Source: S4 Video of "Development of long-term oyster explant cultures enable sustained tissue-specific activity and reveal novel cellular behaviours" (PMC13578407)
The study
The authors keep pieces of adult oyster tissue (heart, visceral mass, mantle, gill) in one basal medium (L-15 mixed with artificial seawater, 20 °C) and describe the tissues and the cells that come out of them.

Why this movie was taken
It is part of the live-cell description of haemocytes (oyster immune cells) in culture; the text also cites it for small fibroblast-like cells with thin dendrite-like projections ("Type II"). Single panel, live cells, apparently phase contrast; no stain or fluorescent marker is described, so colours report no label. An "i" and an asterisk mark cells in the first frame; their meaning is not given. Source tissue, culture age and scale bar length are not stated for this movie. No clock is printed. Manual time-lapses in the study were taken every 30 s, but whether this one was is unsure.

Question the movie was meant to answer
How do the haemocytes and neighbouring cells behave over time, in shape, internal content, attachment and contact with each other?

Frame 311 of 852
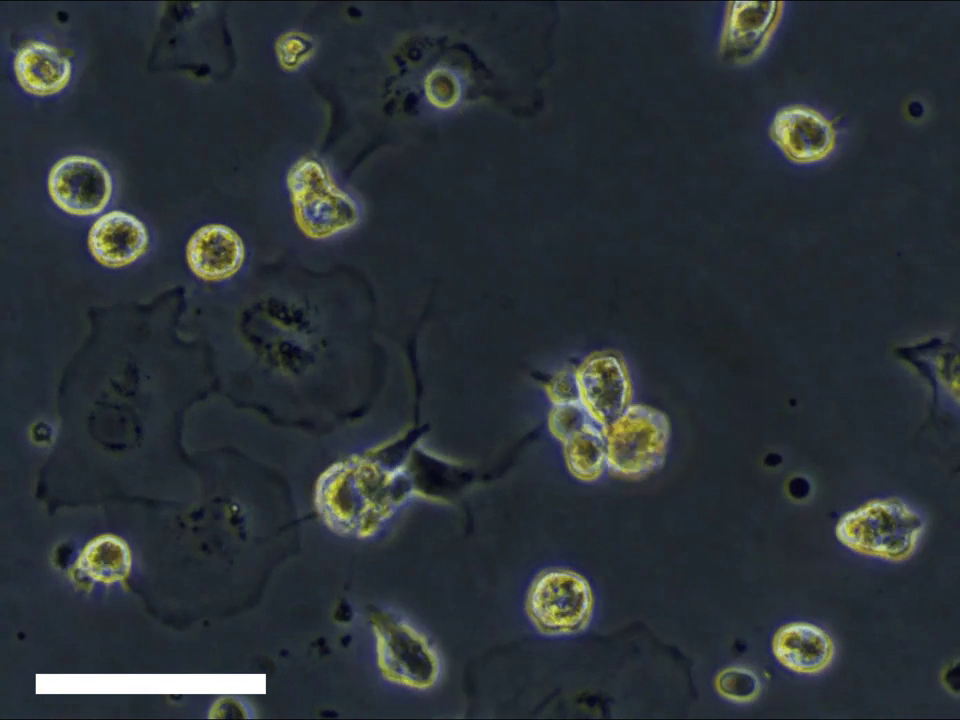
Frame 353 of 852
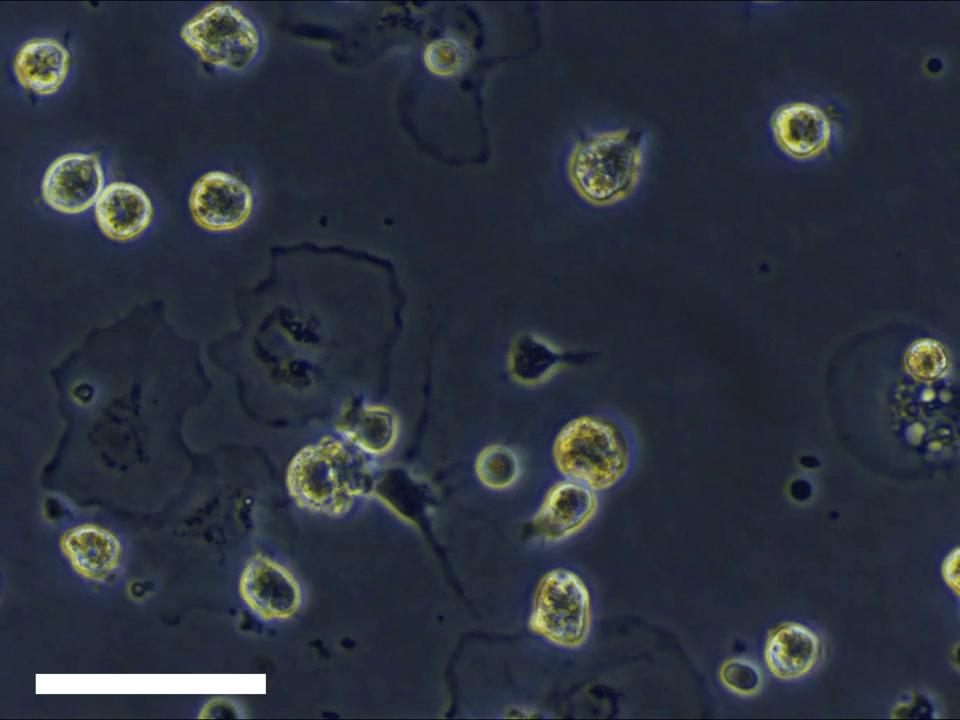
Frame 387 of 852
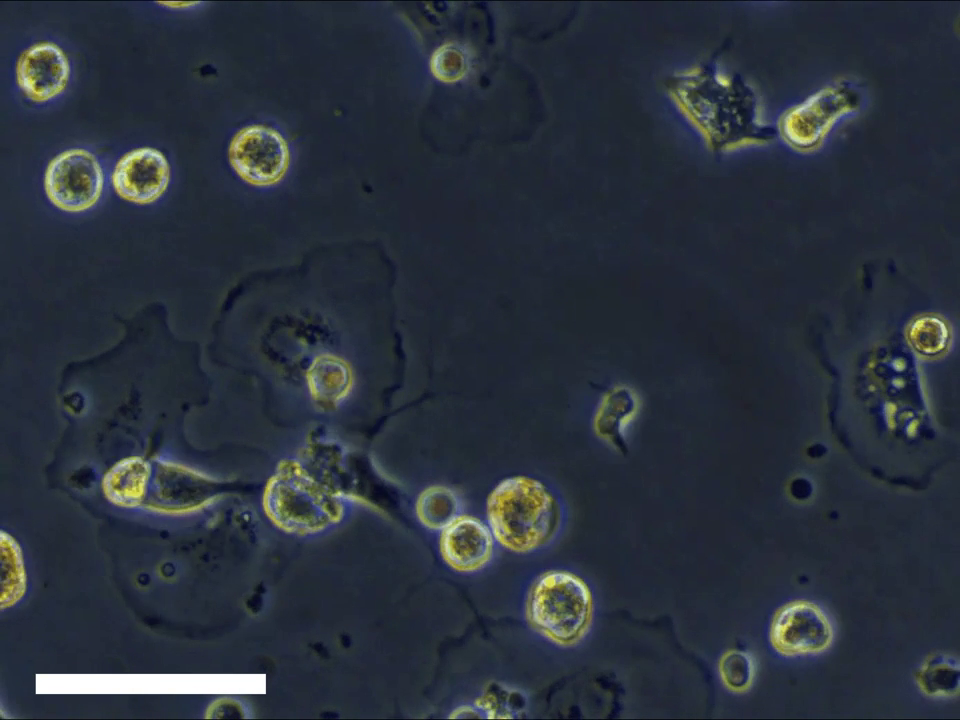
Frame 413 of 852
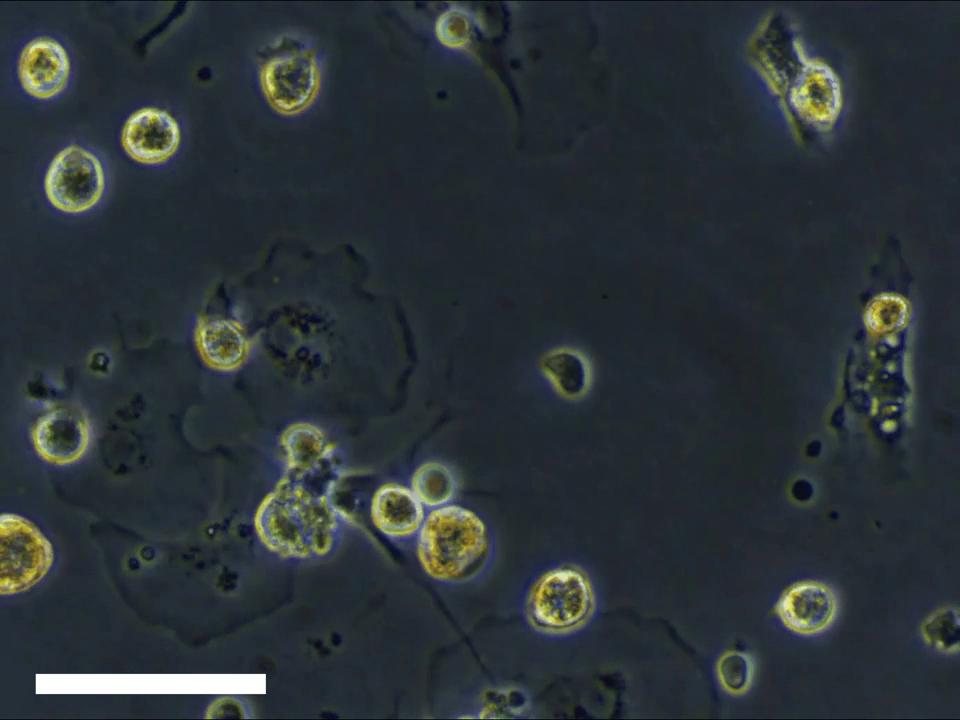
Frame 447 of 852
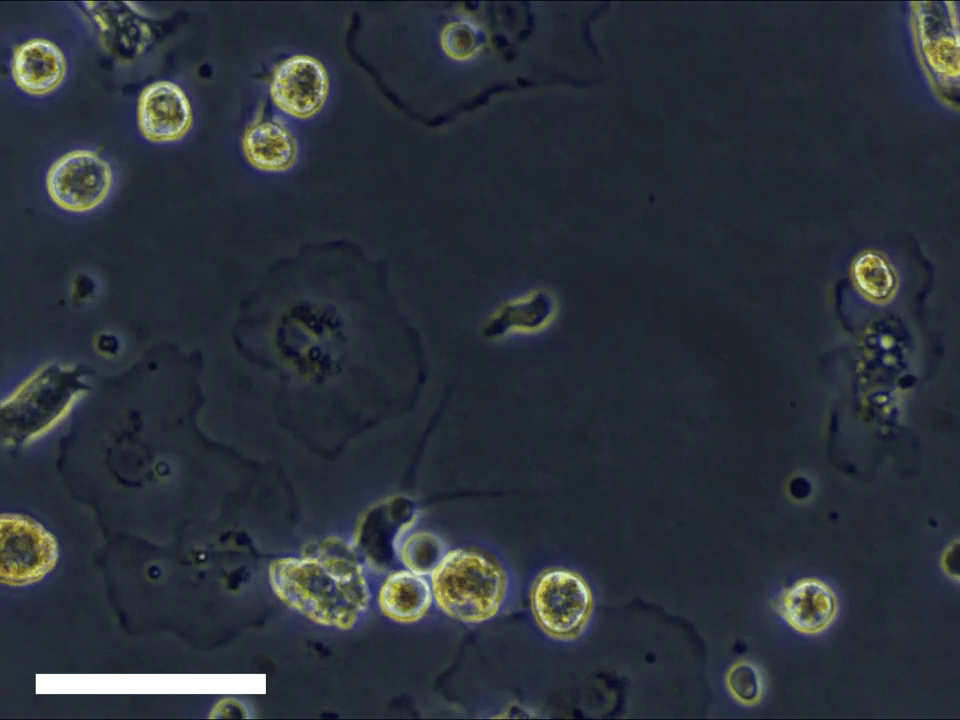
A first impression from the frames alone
Small ring-shaped particles cross a spread haemocyte, pass its granules and leave at another margin. Seen: one ring particle lies outside the left margin (311-315), over the lamella near the granules (340-364), and beyond the upper margin by about 412-437. A second appears below the granules (437), passes beside them (447-461), nears the upper margin (485) and is on open substrate by about 549. Established: rearward actin flow carries surface cargo inward, towards the cell centre. Inference: the outward half of each path needs something else, such as opposing flow from the far side, release, cell movement beneath the particle, or medium flow. With the dark clump on 'ii', this makes up to three pieces of cargo crossing spread haemocytes without visible uptake. The notes describe only the clump. Identity between sampled frames is probable, not certain.

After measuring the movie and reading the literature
One drifting speck crosses an oyster immune cell
One of two tiny loose specks seen on a flattened oyster immune cell moved steadily in to the nucleus and then wandered out the other side without being visibly swallowed, while the second only visited a corner of the cell.

Spread cells commonly sweep small objects bound near their edge toward the nucleus, because the actin sheet beneath the membrane flows inward (PMC5299216). The first reader saw two ring particles go onto a flat oyster haemocyte and come off elsewhere, and asked what moves them outward.

S4 holds 199 true exposures, and fixed debris shows no stage drift. Only one of the two particles crosses. Particle 2 comes onto the lower lamella at about 417, passes 29 px from the nucleus centre at 451, reaches the right-hand margin at about 500 and is on open substrate by about 555. Particle 1 stays on the upper-left lamella and leaves by the neighbouring margin.

Particle 2's two legs differ. Going in, its distance to the nucleus falls in 9 of 9 steps, with persistent direction (cosine 0.80, p=0.001). Going out, before contact, distance rises in 6 of 11 steps without persistence (cosine -0.04), and steps are no larger than on bare substrate. This fits coupling to inward flow, release near the nucleus, then diffusion. None of those three is tested: there is no actin marker, inhibitor or height information. The measurements are not one-sided. The changepoint is marginal, and outward windows ending at 485 reach p=0.0035 to 0.027 for net displacement. Outward transport, known for receptor clusters in T cells, is therefore unlikely but not excluded.

A motile haemocyte is close at both exits (2 of 2): beside particle 2 at 499-501 and beside particle 1 at 413-421, while the margin recedes. Contact may dislodge them, but this is timing only, and motile haemocytes crossing the same cell at 383-405, 72-81 px from particle 1, did not remove it. Particle 2 touches the passing cell at 515-519 and is left behind.

Cell movement beneath the particle is too small to explain the crossing, and nearby particles do not share its upward motion, although a small sideways flow is possible. The crossing does not repeat in S5, the one testable movie, where ring bodies go inward and none is seen to leave.

The text read does not mention it; the paper's figures could not be opened. This is one particle on one cell: a new cell type for known surface transport and Brownian motion, of low interest unless frequent imaging with inert beads and an actin inhibitor shows outward drive.

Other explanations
(a) Pure diffusion throughout, about 0.2. For: steps are equally large on and off the cell. Against: inward run p=0.004 under off-cell diffusion, cosine p=0.0006, though the window was chosen after seeing the track.
(b) Outward active transport (opposing flow or outward actin wave), about 0.12. For: net outward move before contact, p=0.010 for 447-485. Against: outward in 6 of 11 steps, no significant step persistence (p_cos 0.16-0.66), p=0.09-0.30 against off-cell diffusion for windows from 447 on; 0 of 1 for particle 1.
(c) Medium flow, about 0.04. Particle 3 over 417-473 moves (+3.2,+0.6) px per exposure, particle 2 (+4.0,-7.6); y correlations 0.2-0.3. Against this dismissal: x correlates 0.66 with particle 1, and x drift with particle 3 is similar, so a small sideways flow is possible.
(d) Cell sliding beneath the particle: rejected as main cause; nucleus moves about +14,+16 px over 417-491 while particle 2 moves +44,-109. A receding margin does help both exits.
(e) Particle swap, about 0.03: no competing ring near the track over 417-549.
(f) Stage drift, repeated frames: rejected.
(g) Internal vesicle: about 0.01; the same ring is followed on and off the cell.

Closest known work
Nearest: PMC5299216 (opened). Beads placed on the lamellipodial surface of 3T3 cells move toward the nucleus at 46.6 +/- 23 nm/s, matching actin flow and slowed by actin drugs; its introduction cites a bead that is Brownian until coupled. Same: directed inward surface run, diffusive and coupled states. Left as new: an oyster haemocyte, natural debris, and departure after the inward run, in one particle.
PMC12936205 (opened): actin waves carry receptor clusters outward in primary T cells; precedent for rival (b), but receptor clusters, not debris.
PMC2518865 (abstract only): virus particles on HeLa cells alternate random and directed motion.
PMC8599475 (abstract only): mussel haemocytes internalise plastic particles.
No search hit described this in oyster haemocytes.

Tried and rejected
Full-frame phase correlation gave up to 30 px cumulative shift; fixed debris showed none over 301-499, so the shift came from moving cells. The first P1 tracks failed before 335 and after 405, P3 after 473 and P1b over 409-443; those stretches were not used. Ring contrast as a height gauge changed on and off the cell, but so did halo and background, so it proves nothing about height. Ten windows were tested: inward ones are all significant against isotropic steps; outward ones depend on the end point. Distance to the nearest bright cell is unreliable because dark spread cells escape the threshold.

